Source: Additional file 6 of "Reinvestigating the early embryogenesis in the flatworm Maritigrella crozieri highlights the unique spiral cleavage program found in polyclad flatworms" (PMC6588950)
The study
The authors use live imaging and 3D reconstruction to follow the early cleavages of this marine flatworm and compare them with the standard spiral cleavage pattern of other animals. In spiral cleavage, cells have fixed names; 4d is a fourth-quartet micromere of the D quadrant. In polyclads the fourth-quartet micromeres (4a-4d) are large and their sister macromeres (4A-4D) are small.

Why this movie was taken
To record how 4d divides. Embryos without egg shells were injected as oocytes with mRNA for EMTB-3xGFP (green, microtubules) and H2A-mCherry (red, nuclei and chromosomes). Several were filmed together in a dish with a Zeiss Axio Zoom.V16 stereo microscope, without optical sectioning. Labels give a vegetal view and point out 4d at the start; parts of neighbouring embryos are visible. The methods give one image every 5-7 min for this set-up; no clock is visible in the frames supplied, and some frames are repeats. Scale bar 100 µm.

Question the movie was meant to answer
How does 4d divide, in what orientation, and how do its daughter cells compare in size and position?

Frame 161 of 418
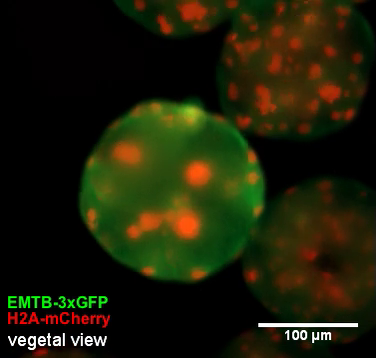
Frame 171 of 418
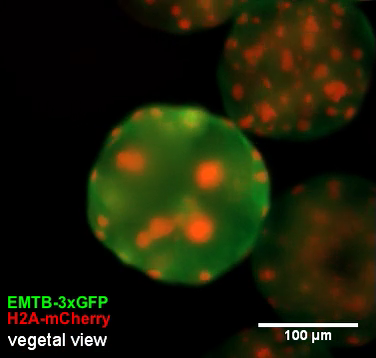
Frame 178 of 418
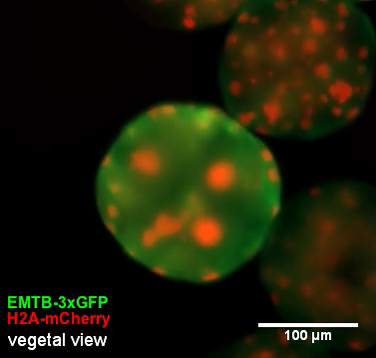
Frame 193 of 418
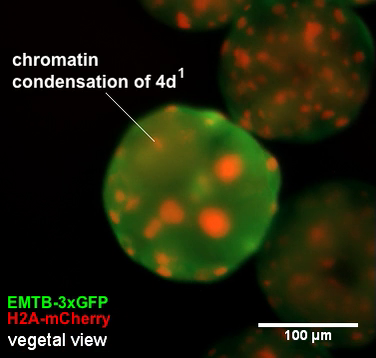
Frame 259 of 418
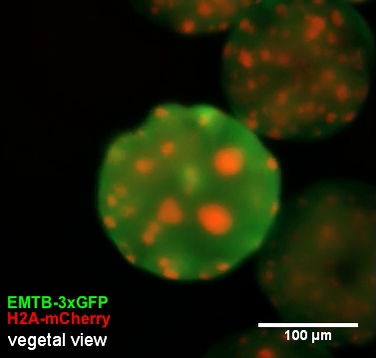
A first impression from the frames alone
The small central macromere nuclei lose their distinct histone signal and a diffuse EMTB-3xGFP patch persists in their place. Seen: four small H2A-mCherry nuclei are discrete in 84-111 and 334-339. They blur after 4d divides, and from about 178 to 298 the centre holds a soft patch richer in EMTB-3xGFP than in histone; the replay repeats this (366-418). The notes call the blur sinking or loss of focus and do not explain the patch. Inference: the macromeres may be internalised as a cluster, may be losing nuclear integrity, or the patch may be an internal cell such as 4d² or microtubules meeting at a central junction. Fragmentation of 4A-4D has been described in other polyclads, so an early sign would matter.

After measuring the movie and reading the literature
Four tiny flatworm nuclei blur, but remain
In one flatworm embryo, four tiny nuclei at the yolk-side pole seem to melt into a green haze, but most of their DNA-marker signal stays in a compact clump inside the haze, so this looks like small cells going out of focus or a little deeper rather than nuclei falling apart.

What could not be tested comes first. There is one embryo, the second half of the movie is a replay, and no optical sections exist, so neither the depth of the central cells nor the number of late nuclei can be settled.

In polyclads the last division of the large vegetal cells leaves the yolk in 4a-4d and makes 4A-4D four tiny cells at the vegetal pole, as the paper shows by SEM, phalloidin/DAPI and reconstruction. The first reader saw their nuclei, crisp while 4d divides, become indistinct, with a green haze in their place.

The blurring is real: local red sharpness drops from 11.3 to about 4. But the histone signal is not gone. It stays at 60% or more of its early level in 45 of 50 measurable late frames, and the clump re-sharpens once, at 386-390. Blurring frame 339 by 4-5 pixels nearly reproduces the final frames. It does not reproduce the dip at 372-383, which is deeper, so some real loss or screening is not excluded.

Nor does the patch follow the loss. It coincides with the four discrete nuclei from 333, before 4d blebs, which argues against 4d2. It was weak before that, as were the nuclei, which were then also blurred. Later, patch and red clump stay within 4 pixels in 42 of 50 frames and move together (the shared starting point makes this somewhat generous). Bright red nuclei give almost no green, so it is not bleed-through. That the patch is the 4A-4D cells is therefore the simplest reading; that they are bright because they lack yolk is untested, and microtubules at the junction of the big cells could contribute.

Why focus is lost is open. I first argued for a purely local change because rim nuclei stay sharp; the added test speaks against that, since edges of the large nuclei blur with the cluster (rho 0.70). Rim nuclei and a crude tilt measure do not follow. Focus and sinking may both act.

In one other embryo, filmed by light sheet during epiboly, the labelled 4A-D bodies stay bright for 29.5 h. Automatic counting there failed (2-5 bodies), so I claim persistence of the cluster, not four verified nuclei.

Fig. 6f-j, apparently the same embryo, prints both states without remarking on the patch; Fig. 7m-p, with the same markers, does not show it. Eventual resorption of 4A-4D is in reviews, and the poor visibility of these nuclei in single views has been reported. The observation is partly right, early breakdown is not supported, and interest is low.

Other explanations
Nuclear breakdown/early degeneration of 4A-4D (about 7%). For: polyclad 4A-4D are said to be resorbed eventually; red dips below the blur model at 372-383; four nuclei not countable late. Against: red retained in 45/50 late frames, re-sharpening at 386-390, nuclei still bright in 1 other embryo for 29.5 h.
Patch is 4d2 (about 3%). For: 4d2 is an internal cell. Against: patch and four nuclei already coincide at 333-338, before blebbing; Fig. 6b and 7n put 4d2 in the interior/animally, not at the vegetal rosette.
Microtubules meeting at the junction of the big cells (about 10%, may contribute). For: central position, no membrane marker, patch ratio rises during 4d mitosis. Against: patch contains and moves with the red clump, though a junction could move with it too.
Bleed-through, saturation or editing (under 2%). Against: far brighter 4b/4c nuclei have green ratios of only 1.04-1.13 in 6 frames.
True internalisation of the cluster: a form of the best explanation, not excluded. In Additional file 2 surface nuclei come to lie outside the cluster and its 2D distance from the outline goes from about 28-36 px to mostly 60-103 px, but with jumps, and later than here as far as can be judged.

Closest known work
Nearest: PMC6588950 (source, opened at passages): same stage, apparently same embryo; Fig. 6 prints both states. What is left as new is only the reading that the patch is the 4A-4D rosette with retained histone signal.
PMC4929743 (opened at passages): M. crozieri small macromere nuclei at the vegetal extreme are invisible in a single view and recovered by multi-view imaging; different microscope, no patch.
PMC3379954 (opened at passages): polyclad 4A-4D stop dividing and are eventually resorbed; eventual fate, not this image.
PMC4124852 (opened at passages): repeats that 4A-4D degenerate.
PMC3995986 (opened): no match for the search words.
PMC4673862 (search listing only, not opened): gastrulation in the snail Crepidula.

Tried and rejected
First automatic tracking of the green maximum jumped; replaced by hand-placed starts with independent red and green centroids. My earlier argument that the blur is local because rim nuclei stay sharp is withdrawn: large-nucleus edges do blur with the cluster (rho 0.70), while rim nuclei do not (rho 0.05 overall, 0.36 late). Tilt measured as distance from centre: no correlation. Replay as independent repeat: rejected. Bleed-through: rejected. Automatic counts in Additional file 2 failed: 2-5 bodies, exactly four in only 9 of 49 sampled frames (also), owing to touching, saturated nuclei and one neighbour; persistence there rests on looking, and 'four intact' is not verified by count. Additional file 8 as a microtubule control: wrong marker and stage.

